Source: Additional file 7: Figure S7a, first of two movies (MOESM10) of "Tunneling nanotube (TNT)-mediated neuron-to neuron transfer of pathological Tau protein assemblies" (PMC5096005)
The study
The authors use cultured mouse neuronal CAD cells and rat primary cortical neurons to study tunneling nanotubes (thin, actin-containing, tubulin-negative membrane bridges between cells) and their relation to the protein Tau, which forms aggregates in Alzheimer's disease.

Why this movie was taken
To watch added Tau fibrils in living CAD cells. Cells were infected with lentivirus encoding GFP-actin (shown in red, pseudo-colour). At 48 h after infection they were incubated for 6 h with 1 µM fibrils of recombinant human Tau (1N4R) labelled with ATTO 568 (shown in green), then washed and filmed. Single panel, one focal plane, spinning disk confocal, 63× oil lens. About 40 frames; no clock or scale bar is visible in the first and last frames. The related figure gives 6 s between images, but the interval for this file is uncertain.

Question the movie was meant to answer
Where are the labelled Tau fibrils relative to the actin-labelled cells and their extensions, and how, if at all, do their positions change over time?

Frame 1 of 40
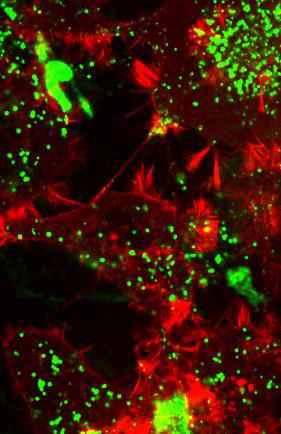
CAD cells, a mouse neuronal line, are filmed after six hours with fibrils of ATTO 568-labelled human Tau, followed by washing. GFP-actin reports the cortex and the filament bundles that support filopodia, ruffles and intercellular bridges. In other cells, Tau fibrils bind surface heparan sulphate proteoglycans, enter by endocytosis or macropinocytosis and collect in endolysosomes. Tunneling nanotubes could offer a further route, carrying fibrils directly from one cell to the next, and the movie can test whether Tau moves along such bridges.

At the start, the cells already carry a heavy Tau load. Discrete puncta lie across most cell bodies and crowd densely in the upper-right cell, probably as fibrils packed into endolysosomes, though one focal plane cannot exclude some still attached to the surface. Much larger masses, some bordered by strong actin signal, are more likely fibril clumps too big to have been taken up whole.

The cells' edges bear stiff actin bundles. From an actin-rich corner of the upper-right cell, a thin, straight process crosses the cell-free gap to the elongated cell below. It resembles a nanotube, but its tubulin content and open-endedness are untested here. Tau puncta cluster at its base; whether they enter it, a still frame cannot say.

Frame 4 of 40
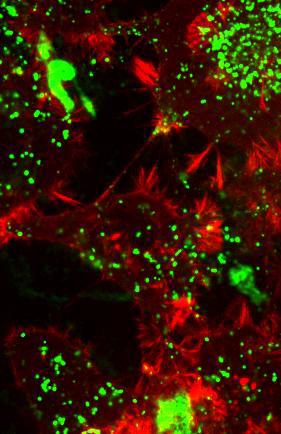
Tau is already travelling along the bridge toward the upper-right cell. Two faint specks lie on the shaft: the one further along steps the same way in every frame, gaining about four of its own widths, roughly an eighth of the bridge, beyond the shared drift of the field. The one nearer the elongated cell gains only about one width, so they do not ride as one. Cargoes pulled by motors on the bridge's actin, or fibrils coupled to actin flow outside or inside it, would both look like this. The bridge stays straight and attached to both cells.

Within the cells, Tau-filled compartments also move. Puncta in the left-hand and elongated cells change position relative to their neighbours, and a loose group gathers in the thin part of the upper-right cell, between its dense cluster and the bridge. Such independent movement suggests endolysosomes carried by motors and jostled within the cytoplasm, supporting uptake for at least some puncta, although movement through the focal plane can also make them appear or vanish.

The larger masses barely change shape, as expected of solid aggregates too big for the cells to transport.

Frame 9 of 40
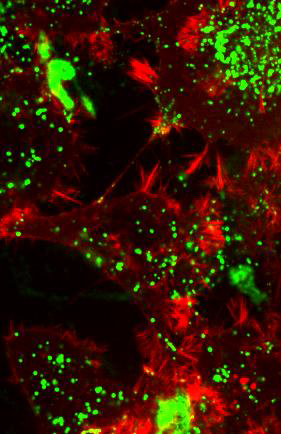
Tau keeps travelling toward the upper-right cell while more Tau sets out from the bridge's far foot. The faint leading speck climbs steadily by about four more of its own widths, whereas the speck behind it hardly advances. At the foot, a punctum that already lay where the process meets the elongated cell brightens abruptly about midway through the interval. It then resolves into two, the front one about two widths up the shaft. The elongated cell is the most likely source, though Tau gathered from the outside or moving into focus there would look similar. Specks at different speeds on one shaft fit separately coupled cargoes better than sliding of the whole bridge. None is seen to enter the upper-right cell.

Within the cells, Tau compartments keep rearranging. Puncta in the narrow, actin-rich region below the elongated cell draw into a short row, and others to its right gather into a tight cluster, probably as endolysosomes follow shared tracks or dock together. In the upper-right cell, the loose group disperses and a string of puncta now lies nearer the bridge base.

Actin bundles also remodel: spikes on the elongated cell converge into a V and ruffles spread and regroup, while the large Tau masses stay put.

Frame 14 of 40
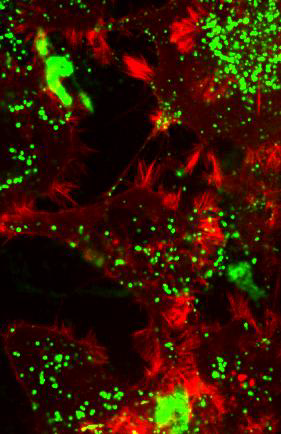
A file of Tau specks advances toward the upper-right cell as the bridge's attachment slides the same way. The far foot moves along the elongated cell's margin toward the bridge's base, more quickly late in the interval. The rearmost speck only keeps pace with it, gaining about three of its own widths. The speck ahead gains more and doubles its lead, leaving two distinct specks just above the cell edge with less overlapping actin signal. It also closes on the slower third speck, while the faint leader far up the shaft keeps climbing. These changing spacings mean that sliding of the attachment cannot account for all the movement. Whether the specks are inside or clinging to the outside is not shown, and none is seen to enter the upper-right cell.

In the upper-right cell, the dense clumps rearrange and some puncta lie scattered in the thin cytoplasm below them, as endolysosomes carried by motors would, with no clear net loosening. A tuft of puncta stays just above the bridge base, keeping Tau at the entrance. Actin ruffles keep remodelling around largely immobile Tau masses.

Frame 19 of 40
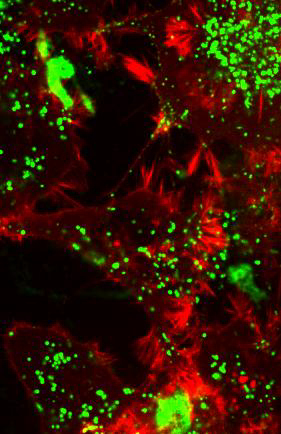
A Tau cargo races up the bridge and reaches the upper-right cell's corner. The bright middle speck of the file catches the dimmer one ahead, the two briefly forming one elongated spot at mid-shaft. It then passes and in a single step covers about two fifths of the bridge. By frame 17 it lies at the lower edge of the Tau-rich, actin-rich corner, some 18 s after starting if images are 6 s apart, and there it slows. The dimmer speck it left behind continues slowly the same way, and the rearmost stays at the foot. The brightnesses before, during and after the encounter support this assignment, although the longest step falls between two images. One cargo overtaking another on one shaft rules out sliding of the whole bridge as the only cause and fits separate motors, perhaps myosins, engaging different cargoes. Whether the cargo is inside the bridge is not shown.

Tau also appears beneath the elongated cell's margin near the foot, separately from the speck still sitting there. It is probably an endolysosome moving or coming into focus.

In the actin-rich neck below, a small group of puncta opens into a ring midway, then strings into a short file, suggesting tethering or shared tracks. The left-hand cell collapses its row of puncta into compact clusters, and its actin fan facing the elongated cell narrows into fewer straight bundles. The large Tau masses stay put.

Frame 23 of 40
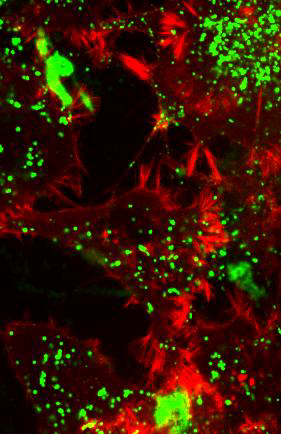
Another Tau cargo sets off up the bridge, while the first to arrive merges with the upper-right cell's Tau-rich corner. The punctum at the far foot first stays put, then leaves and climbs the shaft in uneven steps, the largest about a sixth of the bridge. It meets the slower speck already partway up, leaving a pair near mid-shaft and no clear spot at the foot. Both ends of the bridge hold, and the climb far exceeds the field's drift, so movement of the attachment cannot explain it. A myosin motor on the bridge's actin is a plausible driver, but actin flow carrying a fibril on the outer membrane would look similar.

The earlier cargo creeps the last two of its own widths into the corner and becomes the lowest punctum of the cluster there. Tau has therefore crossed from the far foot to the receiving cell's corner, though whether it lies inside that cell or on its surface cannot be told. A fainter speck behind it also climbs toward the base.

Beside the bridge base, an elongated Tau body gives way to a loose cluster of puncta. Near the largest left-hand mass, actin spikes fan around a smaller Tau clump, perhaps as the cell grips it.

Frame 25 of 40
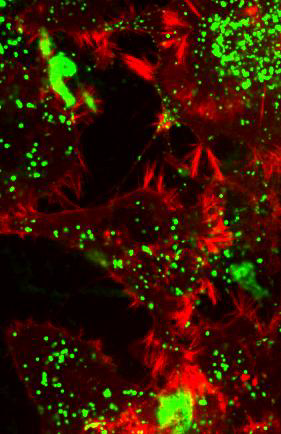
The Tau specks on the bridge keep heading toward the upper-right cell, but separately and in uneven steps. At first the leader edges ahead while its follower stalls, opening a gap. Then they give way to a single elongated spot a little further up, most simply because the follower catches up, although it could also have dimmed out of focus. The gain is a small fraction of the bridge's length beyond the field's drift. Two specks changing spacing on one shaft argues against a uniform sliding of the actin or membrane carrying both. Independent cargoes that engage and release motors fit better, perhaps myosins, though intermittent coupling to retrograde flow could do the same. The spot remains short of the base, so transfer is still unproven.

In the left-hand cell, Tau puncta beneath the largest mass separate, and a couple reposition further along the cell margin, as motile endolysosomes would. The mass itself stays fixed among its actin spikes.

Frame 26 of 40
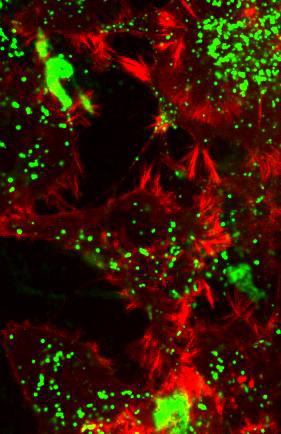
Tau on the bridge pauses. Once the field's shared drift is allowed for, the spot makes no clear progress toward the upper-right cell, though it tightens from an elongated shape into one compact punctum. That fits two specks drawn together, but one leaving focus would look the same. The bridge and its Tau-rich base persist, so the pause looks like a cargo losing grip on its motor or meeting an obstacle rather than loss of the connection. The stop-and-go pattern continues, and transfer remains unproven.

The left-hand cell's Tau compartments are busier. Two neighbouring puncta near its margin appear to part, one shifting toward the largest mass and the other away, while two beneath that mass come to touch. Opposite motions within one small region cannot be drift. They fit endolysosomes engaging opposing motors, probably on microtubules, which are not labelled here. The masses and their surrounding actin spikes stay put.

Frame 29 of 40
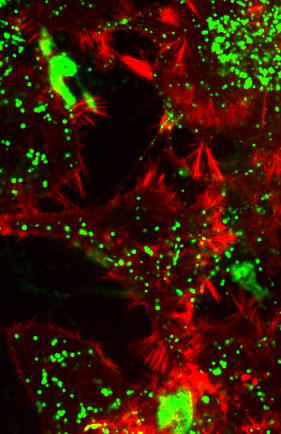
Tau on the bridge resumes its climb, but as two cargoes again. The compact punctum resolves into a closely spaced pair, confirming that it held more than one speck. The dimmer leader then pulls away toward the upper-right cell in lengthening steps, while the brighter follower gains nothing beyond the field's drift. One moving and one stalled on the same shaft again argues against bulk sliding of its actin or membrane, and fits cargoes that engage motors independently, perhaps myosins. Whether they ride inside or outside remains unresolved. The leader nears the Tau-rich base but is not seen to enter, so transfer is still unproven.

In the left-hand cell, the touching puncta beneath the largest mass part and join a file along the cell margin, probably endolysosomes sharing a track. Around the smaller Tau clump, actin spikes become longer and more parallel and reach past it into the gap, so the edge is actively protruding there while the clump stays put.

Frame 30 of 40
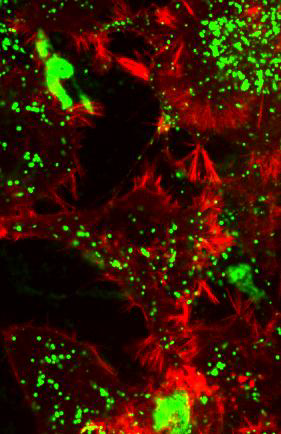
Both Tau cargoes on the bridge now climb toward the upper-right cell. The follower, which had stalled, advances by about its own width beyond the field's drift, and the leader roughly matches it, so their spacing hardly changes. A shared step like this could come from a brief slide of the shaft's actin or membrane as easily as from two motors engaging together. It therefore doesn't add to the case for independent cargoes, which rests on the earlier intervals. The leader looks stretched along the shaft and brighter, just below the Tau-rich base, probably because it has closed on a fainter speck that lay just ahead of it. Neither it nor the follower has reached the base.

In the left-hand cell, the file of puncta along the margin breaks up. Some members dim, probably leaving focus, while a scattered group deeper in the cell tightens into compact clumps, as docking endolysosomes would. The elongated cell's margin near the bridge foot spreads its actin spikes into a broader, branched fringe, while the large masses stay put.

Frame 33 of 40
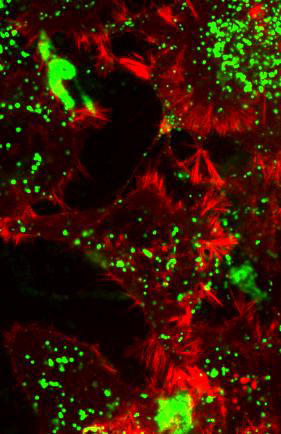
Tau on the bridge keeps climbing, and the leading cargo reaches the edge of the upper-right cell's Tau-rich base. After barely moving at first, the follower makes a jump midway, then slows, gaining nearly twice its own width beyond the field's drift. The leader advances steadily and ends as a small distinct spot touching the base's lower margin, close to where an earlier cargo merged with the cluster. That makes it a likely second arrival, but not proof of entry. A bright punctum also appears just beneath the elongated cell's margin at the far foot, with a faint speck beside it at the attachment. No climb by either is established yet.

From the same base, a second process thickens into a continuous, curved actin strand reaching the neighbouring fan of bundles, with faint Tau specks along it. Actin assembly along a thin existing strand would explain this, though a change of focus could add to it.

In the left-hand cell, a cluster of puncta strings out into a short file, as endolysosomes sharing a track might. The elongated cell's fringe near the bridge gathers into a denser tuft and its far end spreads a broader actin-rich ruffle, both probably local actin assembly. The large Tau masses stay put.

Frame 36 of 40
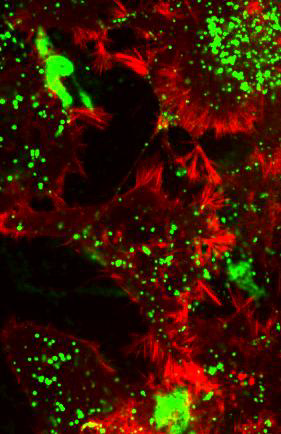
Tau keeps travelling up the bridge toward the upper-right cell. The trailing cargo now climbs steadily, a little under its own width per image and more than twice its width in all beyond the field's drift. Such even progress fits continuous pulling by a motor, or steady coupling to actin flow. The leader joins the lowest punctum of the Tau-rich base, which briefly lengthens along the shaft and then rounds up. Tau has thus reached the corner again, but whether it is inside the cell cannot be told. At the far foot, a faint speck rises off the elongated cell's margin onto the shaft by about four of its own widths, well beyond the drift. It may be another cargo starting the same route, although the attachment's own shift could contribute.

In the left-hand cell, puncta collect beneath the largest mass, and by the end one body is stretched lengthwise, pointing away from the mass. It may be an endolysosome being pulled along a track, or several puncta in line; shedding from the mass isn't seen. Actin spikes beside the smaller clump reorient and overlap it less, suggesting a remodelling, perhaps loosening, contact. The elongated cell's actin tuft also spreads into longer spikes.

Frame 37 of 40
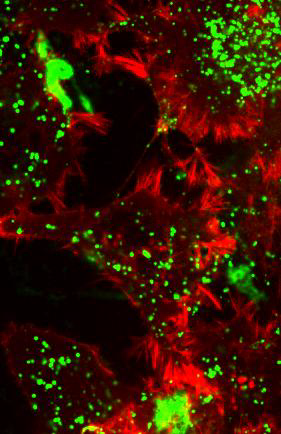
The trailing Tau cargo edges closer to the upper-right cell at much the same pace as before. Measured against the bridge base, which shares the field's drift, it gains about its own width and still sits on the shaft below the actin-rich corner. A sustained slow climb fits a motor working continuously, but coupling to actin flow would look similar. The faint speck at the far foot makes no such gain. The paired puncta at the base keep their arrangement, so it is not shown whether the leader that merged there has gone inside.

Beneath the largest mass in the left-hand cell, the stretched Tau body resolves into a rounded clump and a separate small punctum. It was therefore probably several endolysosomes in line, rather than one being pulled lengthwise.

The upper-right cell's actin fringe facing the gap, previously fairly continuous, breaks into more distinct tufts, and the elongated cell's spikes regroup into parallel bundles. Local filament turnover and bundling probably drive both, although a slight focus change could contribute. The bridge stays attached through this remodelling.

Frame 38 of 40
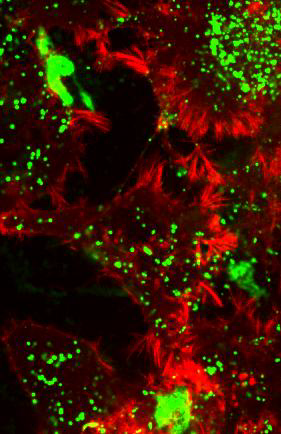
The trailing Tau cargo takes another step toward the upper-right cell. Relative to the bridge base, which moves with the field, it gains about its own width, or roughly a sixth of the remaining gap, and stays a single compact punctum on the shaft. The speck at the far foot makes little or no such gain, so the two again don't move as one with the shaft. That still favours independent coupling to motors, or intermittently to actin flow, although one interval is weak evidence.

At the bridge base, a third punctum becomes distinct just above the pair. It could be Tau that arrived earlier, such as the lost leader, but a resident punctum separating from its neighbours or coming into focus is as likely. Transfer therefore remains unproven.

The narrow tail at the largest mass's lower tip gives way to faint separate specks. Refocusing could do this, so it isn't evidence that the mass sheds fibrils. Nearby, two puncta draw closer together, probably as motile endolysosomes, and the actin spikes beside the smaller clump bend into a more arched bundle.

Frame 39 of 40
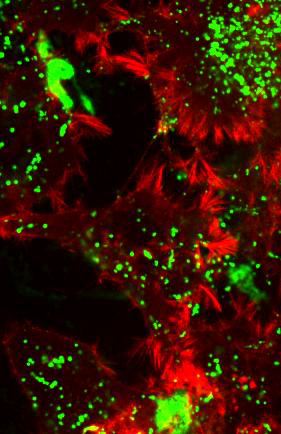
The trailing Tau cargo makes its longest recent step up the bridge and comes almost to the upper-right cell. It gains two to three times its own width relative to the bridge base, roughly halving the remaining gap, while the base and far-foot Tau move only with the field. Such a burst after smaller steps fits renewed motor engagement on the bridge's actin, though a brief coupling to retrograde flow remains possible. The cargo now looks stretched along the shaft, through motion during exposure, pulling, or two closely spaced specks. It is still outside the actin-rich corner, so transfer remains unproven.

At the base, the original pair holds its arrangement while puncta just inside the cell look brighter and more tightly grouped, from clustering or refocusing.

In the elongated cell, neighbouring puncta line up into a short file, probably endolysosomes on a shared track. The arched actin bundle beside the smaller Tau clump straightens, showing that its bend was transient.

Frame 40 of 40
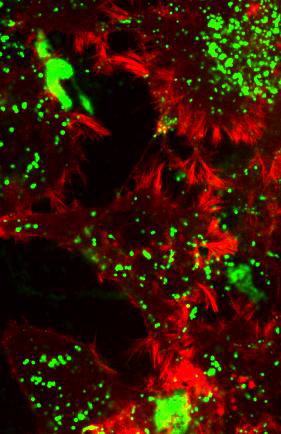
The trailing Tau cargo ends the movie at the threshold of the upper-right cell. After its long step it slows, gaining about its own width or less beyond the field's drift, and its stretched outline tightens into a compact spot just below the actin-rich corner. Motion during the earlier exposure could explain the stretch. Slowing there could mean weaker motor pulling or crowding at the base. The Tau at the far foot moves only with the field. Over the movie, then, Tau clearly travels along an actin-positive bridge toward one cell, but entry, position inside or outside the bridge, and the motor responsible remain unproven.

In the left-hand cell, the elongated Tau body beneath the largest mass gives way to separate puncta along the margin, while the nearby loose cluster opens into a short file. Both fit endolysosomes separating and moving along tracks. The large masses and the adjacent actin bundle hold their places.

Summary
CAD cells hold Tau fibrils as many small puncta, probably endolysosomes, and as larger masses, most likely fibril clumps too big to swallow whole. The movie lasts about 4 min if images are 6 s apart; that interval is uncertain. Throughout, puncta within cells scatter, line up and regroup, as motor-driven compartments would, while the large masses hold their places and actin bundles remodel around them.

A thin actin-positive bridge joins the elongated cell to the upper-right cell. Its far foot slides along the elongated cell by frame 14 (about 1.3 min), but both ends stay attached. Tau moves along it toward the upper-right cell from the first frames. A faint speck climbs steadily in frames 1–14, and two brighter ones set out from the foot by frame 9. In frames 14–17 one of these overtakes a slower speck, races to the upper-right cell's corner (about 1.6 min) and merges with the Tau there by frame 23. The other waits at the foot until frame 20, then catches the slower speck. The two merge, separate and advance partly independently. The slower, dimmer one now leads and merges with the corner around frame 34 (about 3.3 min); the follower stops at the threshold by frame 40.

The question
Largely answered for position and movement. Most labelled Tau overlies cell bodies, some lies in large masses beside actin-rich edges, and some sits on the intercellular bridge and clusters at its base (frames 1, 19, 29, 36 and 40). Puncta over cells move relative to neighbours, while the large masses only follow the field's drift. On the bridge, every sustained movement is toward the upper-right cell, beyond that drift. Speeds range from a stall to about two fifths of the bridge in one image interval. At least two cargoes, in frames 14–23 and 26–34, reach the Tau already at that cell's corner.

The movie doesn't show whether Tau is inside or outside the bridge, enters the receiving cell's cytoplasm, or which motor acts. Tubulin content and open-endedness are untested, so calling the bridge a tunneling nanotube rests on its appearance.

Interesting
1. Tau specks on one bridge overtake, merge, separate and stall independently (frames 14–17 and 20–30). Separate motors, perhaps myosins, could carry them, or each could couple intermittently to actin flow. Confidence is high for independence and low for mechanism. Faster two-colour imaging with photobleached marks on bridge actin, plus myosin inhibition, would test this; a membrane-impermeant quencher would distinguish inside from outside.

2. The upper-right cell builds a broad fringe of radial actin bundles facing the gap (frames 19–40). Over the same period a second strand from the bridge base thickens with actin and links to a neighbouring fan of bundles. This could be a local protrusive front, perhaps linked to contact or Tau, or ordinary ruffling. Confidence is high for the change, low for the cause. Z-stacks, untreated cells and Arp2/3 or formin inhibitors would help.

3. Actin surrounds some large Tau masses strongly but the right-hand one barely (frames 1–40), and its signal around the strongly bordered ones is lower by the end. Cells might grip some masses in attempted engulfment and then let go, or masses may merely lie at different heights. Confidence is low. Z-stacks with membrane dye and similarly sized inert beads would test Tau-specific recruitment.

